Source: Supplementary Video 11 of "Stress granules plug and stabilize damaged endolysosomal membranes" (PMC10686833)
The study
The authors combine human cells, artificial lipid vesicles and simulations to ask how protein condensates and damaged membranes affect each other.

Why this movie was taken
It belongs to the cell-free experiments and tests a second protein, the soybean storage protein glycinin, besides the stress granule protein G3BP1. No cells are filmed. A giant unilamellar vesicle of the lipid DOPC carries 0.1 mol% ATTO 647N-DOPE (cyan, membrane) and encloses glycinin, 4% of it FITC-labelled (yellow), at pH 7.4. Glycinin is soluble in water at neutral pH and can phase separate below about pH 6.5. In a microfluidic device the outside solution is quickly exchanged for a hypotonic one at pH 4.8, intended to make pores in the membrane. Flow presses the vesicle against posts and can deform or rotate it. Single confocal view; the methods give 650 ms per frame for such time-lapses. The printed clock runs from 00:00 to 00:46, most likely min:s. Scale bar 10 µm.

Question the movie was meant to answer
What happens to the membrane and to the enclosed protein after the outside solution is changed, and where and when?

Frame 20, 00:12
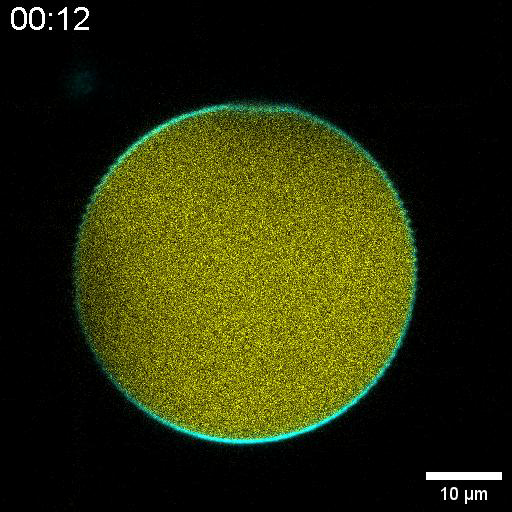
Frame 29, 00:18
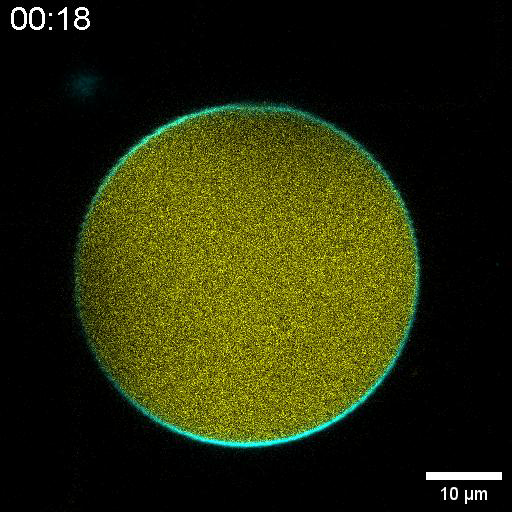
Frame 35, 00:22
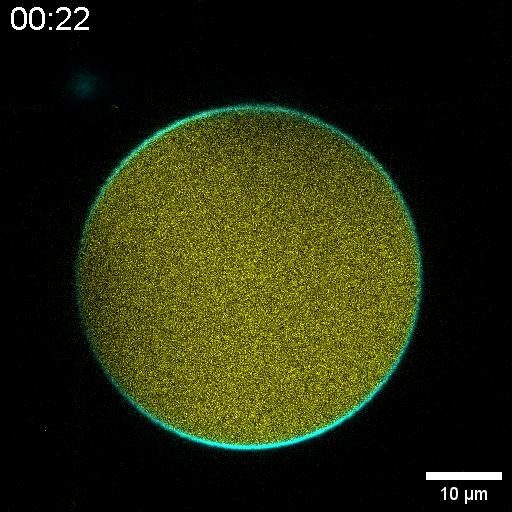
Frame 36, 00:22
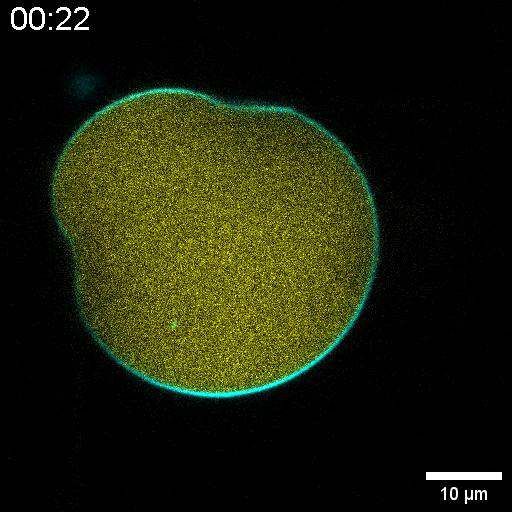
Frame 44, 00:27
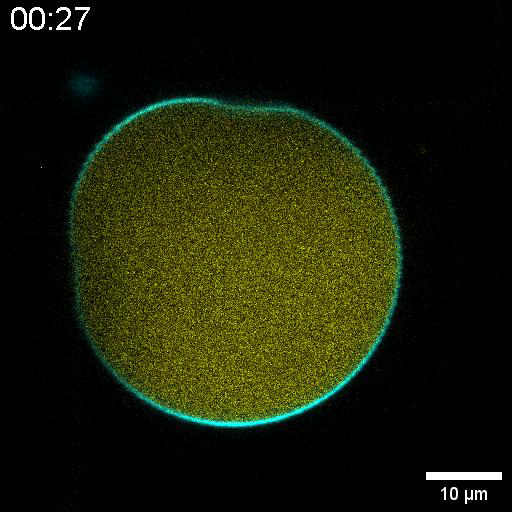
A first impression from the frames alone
The early dark patches dim the membrane label too, so they may be shadows of a dense body present before the visible condensate. My notes read these patches as acid quenching FITC at a small pore. ATTO 647N-DOPE weakens by about 20% at the same places, by about as much as FITC. ATTO 647N is generally regarded as pH-insensitive, so acid alone should not dim it. After 00:30 the shadow of the condensate dims both labels in the same way. A small out-of-plane glycinin body, lipid aggregate or folded membrane at the damaged site could already exist at 00:16. Protein condensation would then precede the second rupture instead of following it. A membrane patch tilted or thinned at a pore is the main alternative.

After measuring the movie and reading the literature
Burst vesicle may keep leaking at its wound
In one filmed vesicle that burst and then looked closed, a spot with slightly less membrane dye and darkened contents came round with the rotation four times in about 14 seconds before the second burst, which fits a leaky scar better than the shadow of a hidden droplet but does not settle it.

What cannot be tested comes first: this is one vesicle in one optical plane, with no pH dye, no z-stack and no second glycinin movie, and the one comparable movie (G3BP1) shows no matching patch.

The vesicle bursts at its upper left in frame 11 and looks whole again one frame later. The first reader saw dark patches that dim membrane dye and protein dye alike, and suggested the shadow of a dense body. The patches are real and there are four: frames 17, 23, 27 and 33, alternating between lower right and upper left. ATTO dims in 4 of 4, by 9-16% at the peak, against 17-28% for FITC, 3.8-7.4 SD outside the same angles in other frames. Crosstalk is excluded and no such FITC patch precedes the burst. But the membrane dip is shallower and narrower than the FITC dip in 4 of 4, so 'about as much' is wrong.

The movie holds its own control. In frames 48-54 the later condensate is out of plane and its shadow takes 0.52-0.87 of ATTO per unit of FITC, over 42-64 degrees of rim. The early patches take 0.26+/-0.03 at the crossings and 0.16+/-0.08 in four out-of-plane frames. That speaks against the same kind of shadow. It is not decisive: frames 28 and 34 show small ATTO losses, the result for all nine out-of-plane frames depends on frame 18 (0.08, or 0.20 without it), an earlier estimator gave crossing slopes similar to the later shadow, and the patches are followed mainly on the shadow's side. No bright protein is seen at any of the four crossings.

The old wound explains more. The sequence 11, 17, 23, 27, 33, then a condensate-bearing gap at the right in 37-38, fits one site turning every 10-12 frames. FITC is weakest near the rim and recovers over 6-12 um. The lumen loses FITC about nine times faster after the burst than before it. The missing dye equals about 1 um of rim. I infer a small leaky scar admitting acid or dilute fluid. It cannot be wide open, because the vesicle re-swells and bursts abruptly at frame 36; a small plug in the scar is possible.

The paper's figure jumps from the rupture to a condensate 22.10 s later, and the text I read, supplementary legends included, does not discuss the interval. Lasting leakage after apparent closure is known for charged vesicles, while neutral ones reseal; swell-burst cycles are known too. What would be new is a leak tied to the old rupture site of a neutral vesicle. A fast z-stack with a ratiometric pH dye would decide.

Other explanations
1. Shadow of an out-of-plane dense body already present at 00:16 (first reader): 18%. For: both labels dim in 4 of 4; same-side visibility as the later shadow; small ATTO losses in out-of-plane frames 28 and 34; an earlier estimator gave crossing slopes like the later shadow. Against: ratio 0.26 and 0.16 against 0.52-0.87 in the known shadow; ATTO dip narrower than FITC in 4 of 4, while the later ATTO shadow is 42-64 deg wide in frames 48-54; no FITC-bright spot near the patch in 4 of 4 crossings (maxima 96-138 against 117-156 in quiet frames), although the body should then be near the plane. A small weak scatterer is not excluded.
2. Small plug or scar in the membrane itself (glycinin or lipid) that displaces dyed lipid and leaks: 15%. Fits the narrow dip, leak and re-swelling; nothing bright is seen. It grades into the best explanation.
3. Tilted or thinned membrane, or light bending by the dilute plume, without a leak: 7%. Rim width unchanged in 3 of 4; does not explain the faster lumen decline.
4. Pocket of fluid from the first burst carried round a healed membrane: 4%. Against: FITC loss is not fading (23, 17, 26, 28%) and ATTO dips persist.
5. Crosstalk, bleaching, noise, ripple: about 1%.

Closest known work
PMC8188222 (opened, passages), nearest: after electroporation some negatively charged PC:PG vesicles close the macropore but stay leaky through long-lived submicroscopic pores, while neutral ones reseal fully. Same: visible closure, lasting leak. Differs: neutral DOPC, osmotic burst, acid outside, encapsulated glycinin, and here the leak seems tied to the old rupture site.
PMC4197780 (opened, passages): hypotonic swell-burst cycles, pores reseal within about 1 s. Same: burst, re-swell, burst. Differs: no residual leak or site memory in the passages read.
PMC10686833 (source, opened): condensate at the pore; interval skipped.
PMC10919074 and PMC10539446 (abstracts only): membrane destabilisation after poration; glycinin condensates on membranes.
Left as new, if real: a localised leak at the old rupture site of one neutral vesicle, before visible condensate. My searches found nothing closer; they cover only openly licensed titles and abstracts.

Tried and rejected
Crosstalk: rim ATTO constant while FITC falls over five-fold. Bleaching: 0.08%/frame before rupture is too slow. Scan ripple: rim sums integrate across it; width unchanged in 3 of 4. Noise: 3.8-7.4 SD at angles chosen from FITC. Shadow: compared with the later visible shadow as positive control twice. The first comparison looked decisive (slope 0.07 against 0.46); a fairer windowed test weakened it to 0.16+/-0.08 against 0.52-0.87, so I no longer claim that ATTO dims only in plane. FITC-bright body near the patch: none in 4 of 4. Strong lipid speck at the patches: none; the only one above threshold was frame 9. Protein specks outside the rim: one near the site's side (frame 21), too few. Video 9: no matching patch.

